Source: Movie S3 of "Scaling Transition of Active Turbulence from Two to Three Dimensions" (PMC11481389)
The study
The authors seal dense suspensions of swimming Escherichia coli (strain BW25113 carrying the light-driven proton pump proteorhodopsin; cells about 3 µm by 0.8 µm, about 6% by volume) between two parallel walls. They vary the gap height H from 2 to 400 µm and measure the flow.

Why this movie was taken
It is a representative example from a thick sample, H = 170 µm (printed above the panels); companion movies show H = 10 and 30 µm. Left: bright-field video, contrast adjusted, no fluorescent marker. Right: the vorticity (local rotation) field of the same view, calculated by particle image velocimetry, with streamlines drawn over it. No colour key is given, so which colour means which rotation direction is not stated. The view is in the plane parallel to the walls; the focal depth for this movie is not stated. Videos were recorded at 30 frames per second and the movie plays in real time; no clock is printed. Scale bar 50 µm.

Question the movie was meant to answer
What does the flow of the bacteria look like at this chamber height, and how does it change over time?

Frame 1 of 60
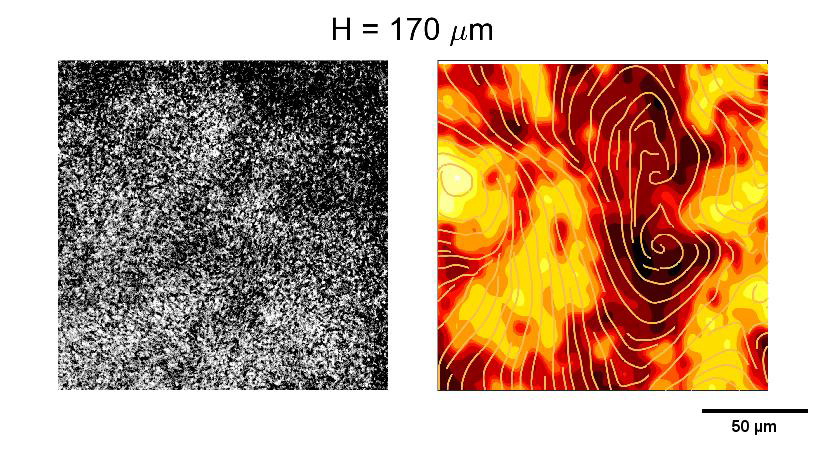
Each swimming E. coli turns a bundle of helical flagella with rotary motors run by the proton gradient across its membrane, which proteorhodopsin can help maintain by pumping protons out in light. The bundle drives fluid backward while the body drives it forward, so each cell is a "pusher" that stirs its surroundings. At 6% by volume the cells sit roughly one body length apart, close enough for these flows to carry and turn their neighbours. In other dense pusher suspensions, this coupling destabilises uniform swimming and produces swirling collective flow without any external drive. Nearby walls damp such flow, so the experiment varies the gap to ask how far that limits it; here the gap is 170 µm, more than fifty cell lengths.

The suspension is already collectively organised: cells crowd the whole bright-field view, yet their flow is coherent over tens of micrometres. One elongated rotating region, about 50 µm wide and over 100 µm long, encloses two swirl centres roughly 35 µm apart, probably vortices merging or splitting. Regions at the other end of the vorticity scale flank it, presumably rotating oppositely, including a compact vortex at the field's edge. Streamlines spiralling into the centres may reflect fluid leaving this plane, or measurement noise. Persistence cannot be judged yet.

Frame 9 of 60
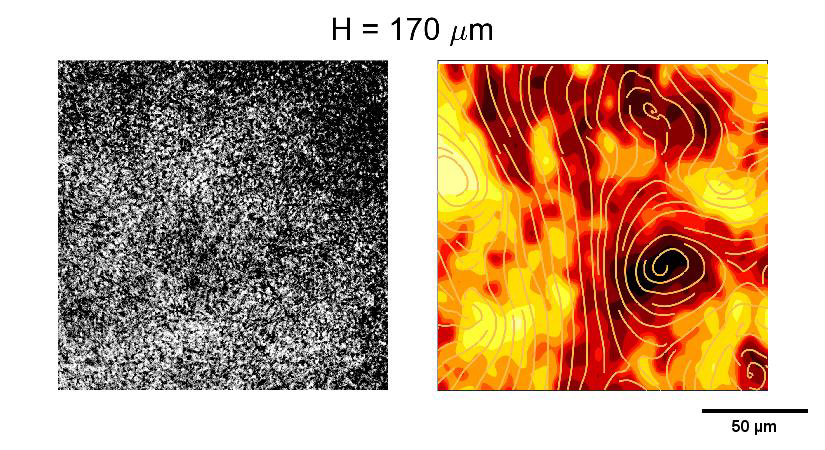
The swimming *E. coli* are reorganising their collective flow: the elongated rotating region has split, which settles the earlier merge-or-split question. Its lower part has tightened into a compact vortex with nearly round streamlines and stronger vorticity at its core, and its centre has drifted only about 10 µm. The upper swirl lost its defined centre, and a weaker one now sits near the field's edge, about 75 µm from the strong vortex. Fluid with vorticity nearer the opposite sign has come between them.

The compact vortex at the opposite edge persists. Between it and the strong vortex, the flow forms a stream that crosses most of the view, as expected between counter-rotating neighbours. Probably cells aligned by the shear push together and keep feeding the rotation against viscous drag, while less well-aligned regions break up. Flow through the depth could also reshape the vortices, but this plane cannot show it.

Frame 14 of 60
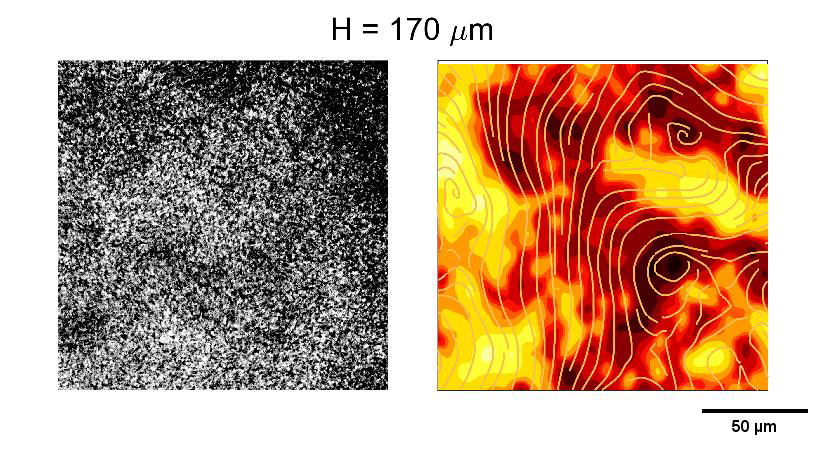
The bacterial vortex that had tightened is now weakening in place. Its centre has drifted only about 5 µm, but the strongly rotating core stays intense briefly and then loses about a quarter of its rotation rate, and the streamlines on its lower side open out. At this scale, viscosity leaves the fluid almost no inertia, so the vortex cannot coast; the cells sustaining it have probably lost some of their shared alignment, through shear, tumbling or exchange with other depths. This tempers my earlier suggestion that aligned cells keep feeding the rotation.

Meanwhile the opposite-signed region between the two swirls has roughly doubled to a band about 80 µm long, with hairpin streamlines. The upper swirl's centre has moved about 20 µm toward it. Like-rotating neighbours drive fluid in opposite directions where they face each other, which produces such shear. The vortex at the far edge keeps its rotation rate while its core shifts about 15 µm inward and toward the lower edge, and the stream beside it persists, part of a net drift of 30–40 µm/s across the view. Bright-field shows the cells still densely packed, so the flow is rearranging without an obvious change in crowding.

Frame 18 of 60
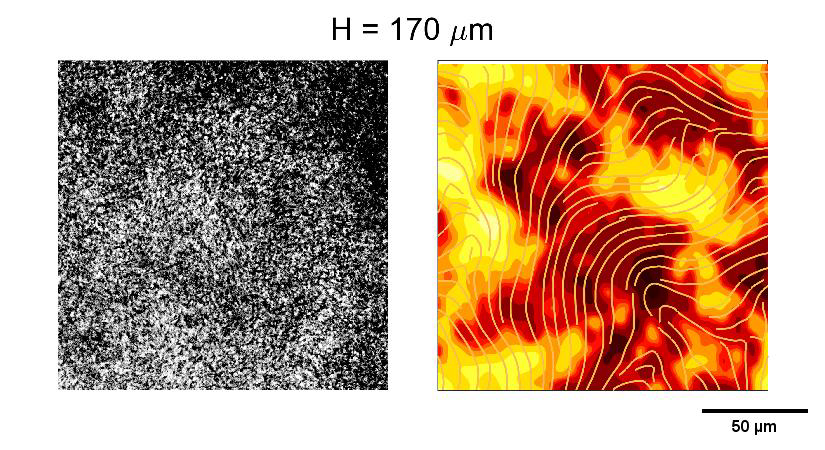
The bacteria are opening their closed swirls into bent streams as a crossing stream strengthens and rotation fades. The compact vortex has lost its closed loops: its streamline centre slid about 15 µm toward the lower edge, spiralled briefly, then opened into a hairpin. The strongly rotating core moved a similar distance and still stands out, but its mean rotation falls by about another quarter, continuing the earlier decline. Meanwhile the stream through it turns from mostly toward the lower edge to mostly toward the far edge and quickens from about 30 to 40 µm/s. A stream can open loops without removing vorticity, so both changes probably contribute: the cells there still drive some rotation, while the neighbouring stream dominates the local flow.

The upper swirl lost its centre sooner and now forms an arching stream. Between them, the opposite-signed band persists and has thickened, as expected where streams curve in opposite senses. Similar fluid has also spread in along the upper edge, narrowing the link between the like-rotating regions. The cells remain densely packed, so changing alignment, or exchange with other depths, explains this better than crowding.

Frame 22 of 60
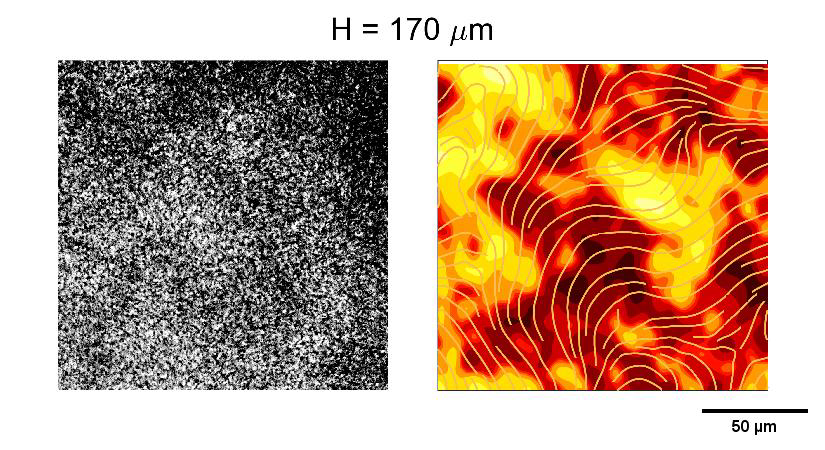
The bacteria are now flowing as one winding stream, and the last compact core of the earlier vortex is dispersing into it. The hairpin stays tight for most of the interval, then opens into a broad arch. Its concentrated core breaks into weaker patches spread beneath the arch, and peak rotation drops by roughly another quarter, continuing a steady decline. The stream over the core's old place quickens from about 40 to 60 µm/s. Relative to the view's net drift the patches still circle as one broad, slower swirl, so the cells probably keep a loose common turning while the stream carries them toward the far edge.

The opposite-signed band has joined smaller patches below it, forming a hook that runs roughly 40 µm down the arch's flank. Vorticity changes sign where the stream reverses its bend, as expected for a meander. The far-edge vortex is patchier, while nested arches have widened at the lower edge, possibly around a swirl centred outside the view. Streamlines crowd and kink in the upper stream, which could mean cells and fluid are leaving this plane, though streamlines alone cannot prove it.

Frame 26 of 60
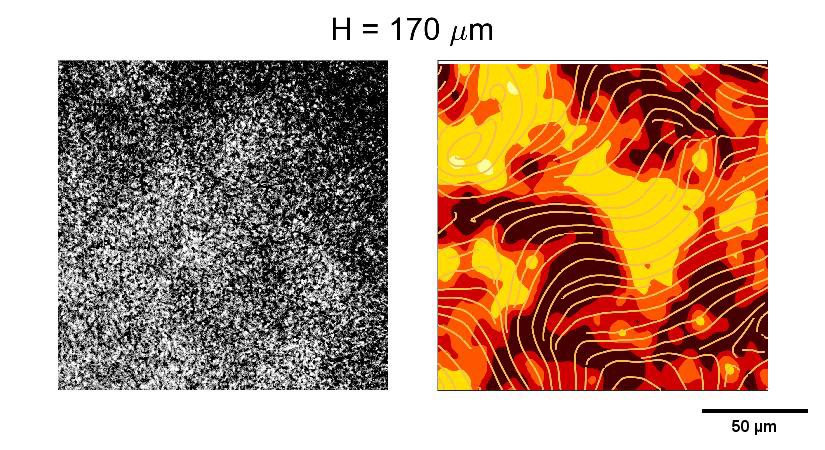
The bacteria are assembling a new vortex while keeping the winding stream beside it. Fluid in the corner beyond the arch's far flank was already rotating, but its streamlines were mostly open. A swirl first closes near the edge, a second appears about 35 µm away, and both then lie within one elongated set of loops. This reverses how the earlier vortex opened: mean rotation in the patch rises by about 40% while the stream crossing it slows from about 35 to 28 µm/s. Both changes favour closure, and cells there have probably aligned into a shared turn. Two growing swirls could also join this way.

The hook beside the arch fills into a broad wedge within the same sense of rotation, and the meander keeps its shape as it is carried toward the far edge. The arch's own rotation extends to the edge, separating the new vortex from the patchy remnant of the far-edge vortex. The latest map uses fewer vorticity steps, so its flatter, darker patches do not themselves establish a change in rotation strength. Cells remain densely packed.

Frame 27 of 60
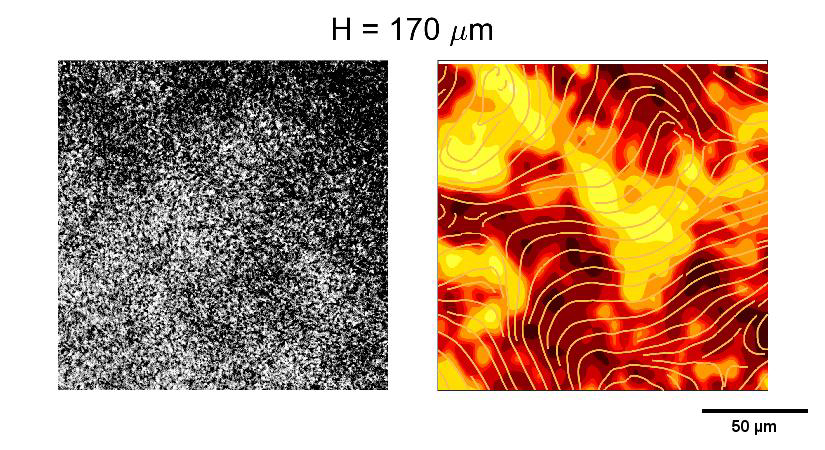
The bacteria are holding the same flow pattern over this short interval: the winding stream keeps its arch and reversed bend, and the wedge of opposite rotation stays between its flanks. With finer vorticity steps restored, the wedge shows its strongest rotation along an oblique ridge where the stream curves. The arch's rotation looks patchier, but the changed steps prevent reading that as weakening. The pattern's persistence shows that neighbouring cells still move coherently, probably because their alignment and shared flow change more slowly than this interval.

The new vortex is less settled than its closed loops suggested. Its upper swirl still curls tightly, but the small closed loop around its lower centre has given way to open arcs, although the rotating patch remains. A slight change in the net stream, or noise in the velocity estimate, could open such loops without removing the rotation, so this does not yet show the vortex failing.

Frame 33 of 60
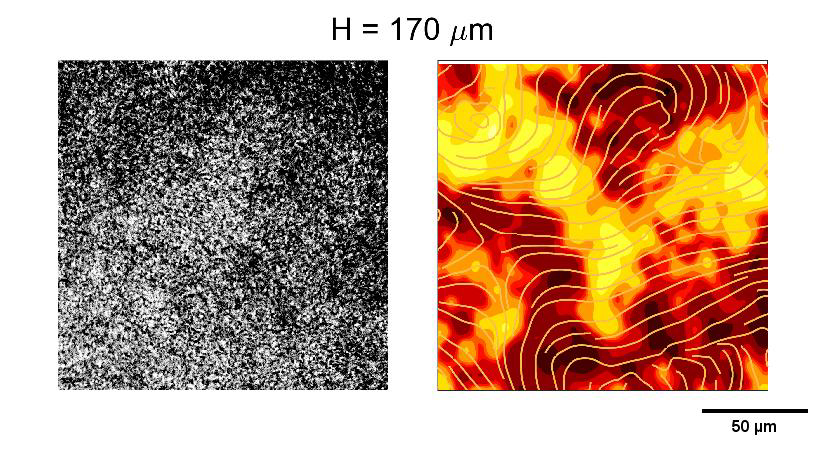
The bacteria are resolving the new vortex into a single swirl while a net stream of about 40 µm/s carries the whole pattern roughly 12 µm toward the far edge. Its tight upper curl and displaced lower centre give way to one nested set of loops, so the earlier loss of closure was not its failure. Its mean rotation barely changes, so the cells there probably already shared this turning, and a small easing of the stream through it may be enough to let the loops close.

The wedge of opposite rotation is remodelled rather than lost. It narrows and its tip reaches about 15 µm farther into the stream's bend, roughly a third of which is the pattern's drift. Meanwhile the upper arch's rotation pushes down from above, leaving a Y-shaped region with one arm toward the far edge. The upper arch tightens into a hairpin as this happens. Strong bends probably turn neighbouring cells, whose pushing then maintains the shear.

Loops along the lower edge come partly into view, supporting the swirl I suspected there. The far-edge vortex remnant fragments further, so renewal and decay proceed side by side.

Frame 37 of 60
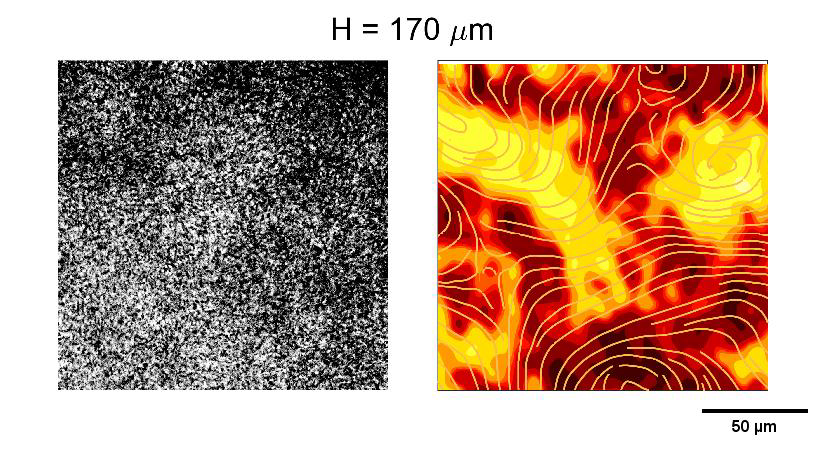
The bacteria are condensing part of the Y-shaped sheared region into a separate vortex. Its arm on the side away from the earlier new vortex first curls inward, then closes into a compact swirl about 50 µm across. The link to the wedge breaks up as opposite rotation fills the gap. Rotation there rises modestly while the stream through it stays near 40 µm/s, so the cells have probably come to share one turning motion instead of simply bending with the stream.

At the lower edge, uneven arches become smooth nested loops around a strongly rotating core, bringing the suspected swirl into clearer view. It and the compact vortex counter-rotate, so both drive fluid the same way where they face each other, and the stream between them straightens.

The earlier new vortex stretches into an oblique band as the net stream carries it toward the edge, while the upper hairpin's turning centre retreats to the upper edge. The wedge's tip frays and withdraws slightly, so its deeper reach was temporary.

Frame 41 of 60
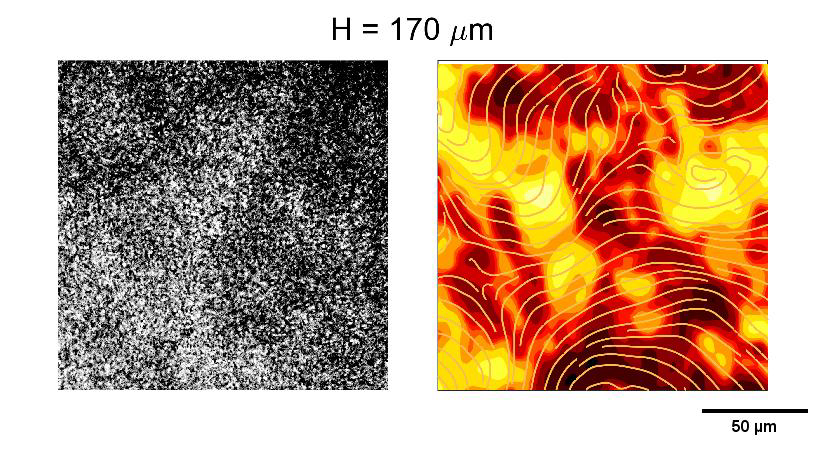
The bacteria are breaking the oblique rotating band into separate patches while sustaining the compact vortex beside it. The band stays continuous at first, then narrows at a neck and pinches off an oval patch about 25 µm across, with smaller fragments nearby. Its upper part keeps a strong core, but the loops at the edge open into U-shaped bends. Opposite rotation moves in on both sides of the neck, so the cells there have probably stopped turning together as the stream bent across them. Exchange with other depths could do the same.

The compact vortex drifts only about 5–10 µm and its inner loops flatten, yet its rotation stays strong, so it has outlasted the connection to the band it grew from. The lower-edge vortex also persists, though its centre now lies at or just beyond the edge. The stream between these two arches again, so the straightening I noted was temporary.

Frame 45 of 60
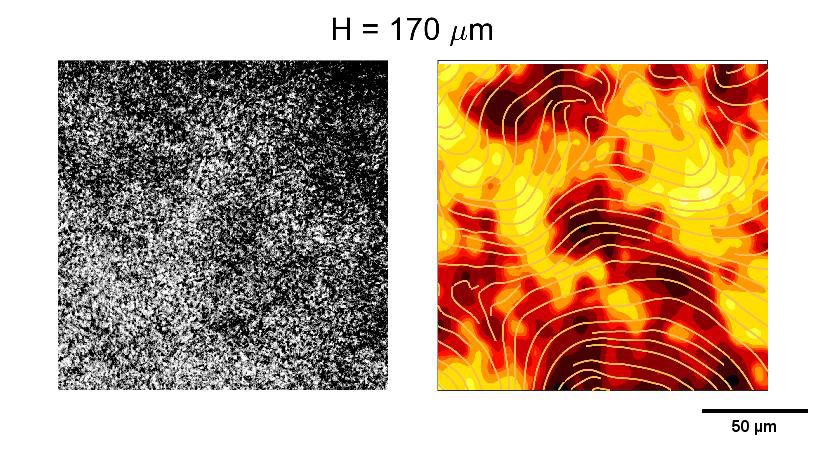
The bacteria are relinking regions that had separated, while the compact vortex opens into the winding stream. The oval patch rejoins the oblique band almost at once, so the pinch-off I described was temporary. Rotation of the same sense then spreads over the central arch, joining the band to the compact vortex and cutting the opposite rotation below off from the upper region. Streamlines in this bridge still arch the other way, so its rotation probably comes from speed differences across the stream rather than cells circling together.

The compact vortex keeps a tight spiral at first, then its curl shrinks upward and opens into U-shaped bends. Its mean rotation holds while the stream through it quickens from about 40 to 50 µm/s, and relative to the net drift its loops stay closed. The stronger stream therefore explains the opening better than cells ceasing to turn together.

Opposite rotation under the arch consolidates into an oblique ridge reaching toward the persistent lower-edge vortex, and the upper hairpin's turning centre moves back into view. Regions of rotation are thus outlasting their closed loops and reconnecting, with cells still densely packed.

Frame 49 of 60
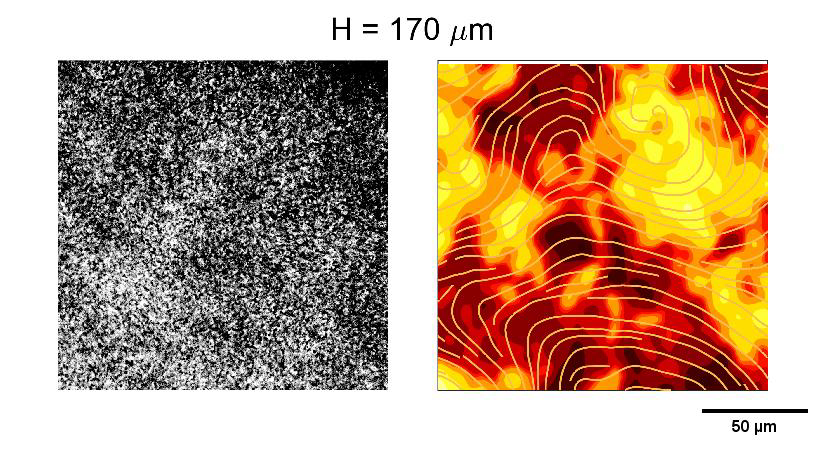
The bacteria are closing the compact vortex again as the bridge that linked it to the oblique band breaks. Its U-shaped bends close early, then coil into nested spirals around a persistent rotating patch, now about 75 µm across. Its mean rotation rises by about a tenth although the stream through it remains above 50 µm/s, and the loops centre about 35 µm from the strongest rotation. The cells there therefore kept turning together, with the stream setting where loops could close.

From above and below, opposite rotation first reaches into the bridge in tongues, then meets across the central arch. The bridge was therefore temporary. The streamlines kept arching throughout, and the rotation now matches their bend, so speed differences across the stream have probably evened out. The upper hairpin briefly curls into a small swirl, then opens into nested arches that continue down into this column.

Below, fragmented streamlines near the side edge become smooth bends alongside the lower-edge vortex, whose sheared region widens while the oblique band retreats. With cells still dense, neighbouring groups are probably realigning, although exchange through the depth could contribute.

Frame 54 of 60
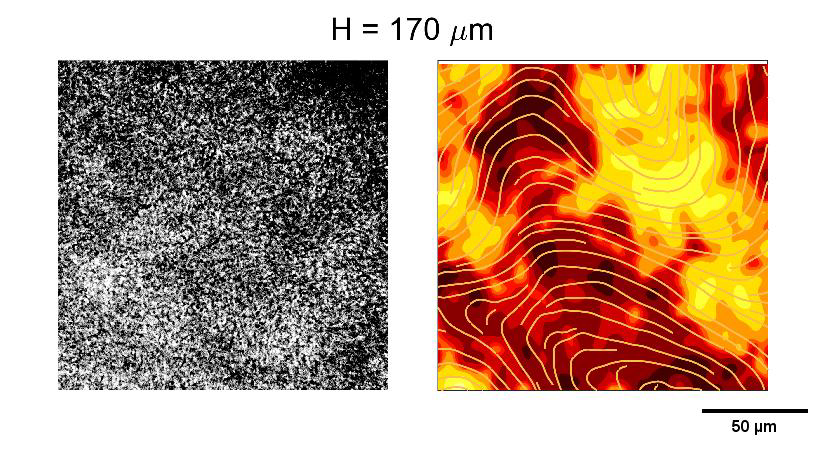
The bacteria are drawing the lower-edge vortex into view while the compact vortex above reopens. The compact vortex's loops stay closed and lengthen as their centre moves toward the upper edge, then open into U-shaped bends. Its mean rotation hardly changes, and relative to the view's net drift of about 45 µm/s its loops never open, so the cells still turn together. The rotating patch itself is carried slowly toward the far edge. This is the second such opening, so loop closure is a poor measure of how long the rotation lasts.

Along the lower edge, arches become hairpins and then elongated loops whose turning centre lies inside the view. Opposite patches in the sheared region above shrink or scatter, leaving broader, more uniform rotation under the arching stream, as if neighbouring cells were aligning along it. The column to the upper hairpin survives only as a narrow neck, pinched by rotation from both sides.

Near the side edge, the bends fray into short hooks where streams part, so the smoothness I noted there was temporary.

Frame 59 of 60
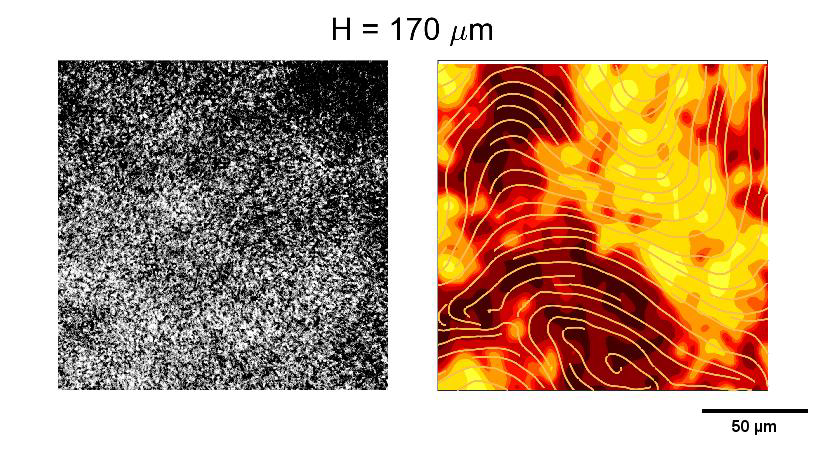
The bacteria are gathering the lower-edge rotation into a compact vortex and building a smaller swirl of the same sense beside it. The larger vortex's inner loops open and reclose repeatedly, so closure remains unreliable, but they end as a tilted nest around a centre about 10 µm inside the view. Strong rotation now fills most of the surrounding arch, suggesting that cells across it turn together more uniformly.

Toward the side edge, the short hooks I called frayed curl into a small swirl, then sit as a tight hook at the edge. A patch of weaker or opposite rotation separates it from the larger vortex, as expected where like-rotating neighbours shear the fluid between them.

The compact vortex above closes only briefly, then stays as U-shaped bends over persistent, patchier rotation. The neck to the upper hairpin shifts but survives. With cells still dense, the flow keeps reorganising without settling, probably through continual realignment and exchange with other depths.

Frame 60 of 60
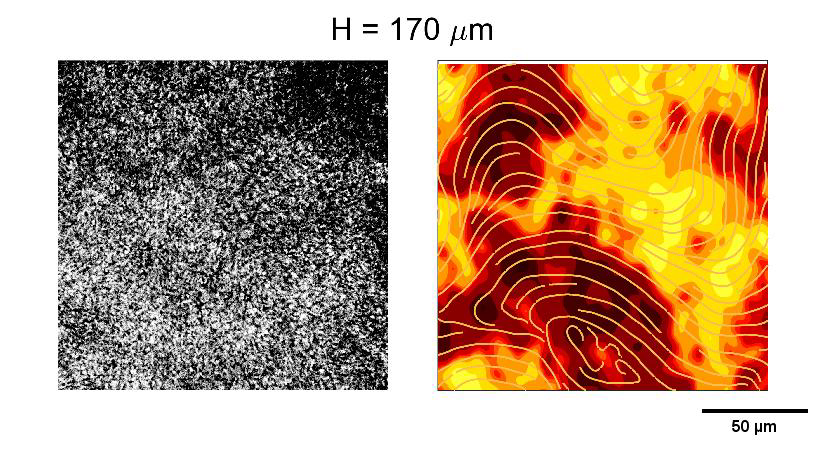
The bacteria may be joining the two like-rotating swirls at the lower edge into one broader rotating region. The patch of weaker or opposite rotation between them largely fills with the larger vortex's sense of rotation, and the tight hook at the side edge opens into a bend about 15 µm farther in. If neighbouring cells have come to turn together, this would remove the shear that separated the swirls; but it appears in a single step, probably a thirtieth of a second, so it could also be a fluctuation.

The larger vortex keeps its outer loops, but its single centre gives way to two small curls around a spot of weaker rotation. Flow is slow near a vortex centre, so this could be measurement noise as easily as a real split.

The neck to the upper hairpin now breaks as opposite rotation crosses it, although the stream still arches through, as when the earlier bridge broke. The compact vortex above remains as U-shaped bends. To the end, the suspension shows vortices tens of micrometres wide that reconnect as a net stream carries them, without settling, probably because cell alignment and shared flow continually reshape each other.

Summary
Each *E. coli* uses the proton gradient across its membrane to turn its flagella and pushes fluid as it swims. In a dense suspension these flows carry and turn neighbouring cells, which probably sustains the collective motion; earlier work on *E. coli* found hydrodynamic coupling to be its main driver (PMC6877613). The bacteria are already swirling at frame 1, in an elongated region with two centres. It has split by frame 9, leaving a compact vortex whose rotation then declines steadily; its loops open by frame 18 and its core disperses by frame 22. A new vortex closes by frames 26–33, while sheared flow condenses into another by frame 37. That vortex opens around frame 45, recloses by 49 and reopens by 54, yet its rotating patch persists. By frames 54–60 the lower-edge vortex has come into view. Throughout, a net stream of about 25–45 µm/s crosses the view, turning from toward the lower edge to toward the far edge and carrying the vortices with it. Cells stay densely packed, so changing alignment and flow through the depth are the likelier causes. No clock is printed; cell displacements grow evenly from frame to frame, so at 30 per second the movie spans about 2 s.

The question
At H = 170 µm the bacteria form vortices roughly 50–75 µm across, joined by winding streams, with both senses of rotation side by side (frames 1, 33, 49). The flow averages about 50 µm/s. Vortices split, open, reclose and drift across the view's edges (frames 9–22, 26–37, 45–60) without either sense of rotation taking over, but the net stream toward the far edge lasts from about frame 25 to the end. The companion movies, measured the same way, show smaller, slower flow in thinner chambers: rms speed about 15, 40 and 60 µm/s and vorticity correlation length about 9, 15 and 23 µm at H = 10, 30 and 170 µm (the 10 µm values are rough, as the method smooths small swirls). Earlier work found vortex size set by channel height from 8 to 50 µm (PMC6877613); here it grows far less than the gap. The view is only about 155 µm wide, narrower than the gap, so the net stream may be part of a larger circulation. Flow along the depth is unseen, and one movie per height gives no spread.

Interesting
1. Rotation outlasts closed swirls. The compact vortex loses its loops around frames 45 and 54, but its mean rotation barely changes there, and subtracting the view's mean flow leaves its loops closed. A stream of 40–55 µm/s sweeps through it, so closed loops sit away from the strongest rotation or vanish. The first vortex differs: it really weakens from frame 9 to 22 while the stream strengthens. I am confident of the pattern, less of why cells stop turning together. Tracking labelled cells would test it.

2. Like-rotating regions join and separate repeatedly: the pinched-off patch rejoins its band (frames 41–45), a bridge breaks (49), and lower-edge swirls may begin joining in the last step (59–60). Neighbouring groups may exchange alignment. Confidence is moderate, because contour steps and velocity noise can make or break thin links. Measuring cell orientation alongside vorticity, with error estimates, would test it.

3. Streamlines spiral inward (frames 1, 49) and crowd or kink (22), which could mean cells and fluid leave the plane, making vortices sections through three-dimensional flow. Confidence is low: the in-plane divergence I can estimate is similar to that in the 30 µm chamber, and noise, or cells swimming relative to the fluid, could look similar. Simultaneous imaging at several depths with passive tracer beads would test it.

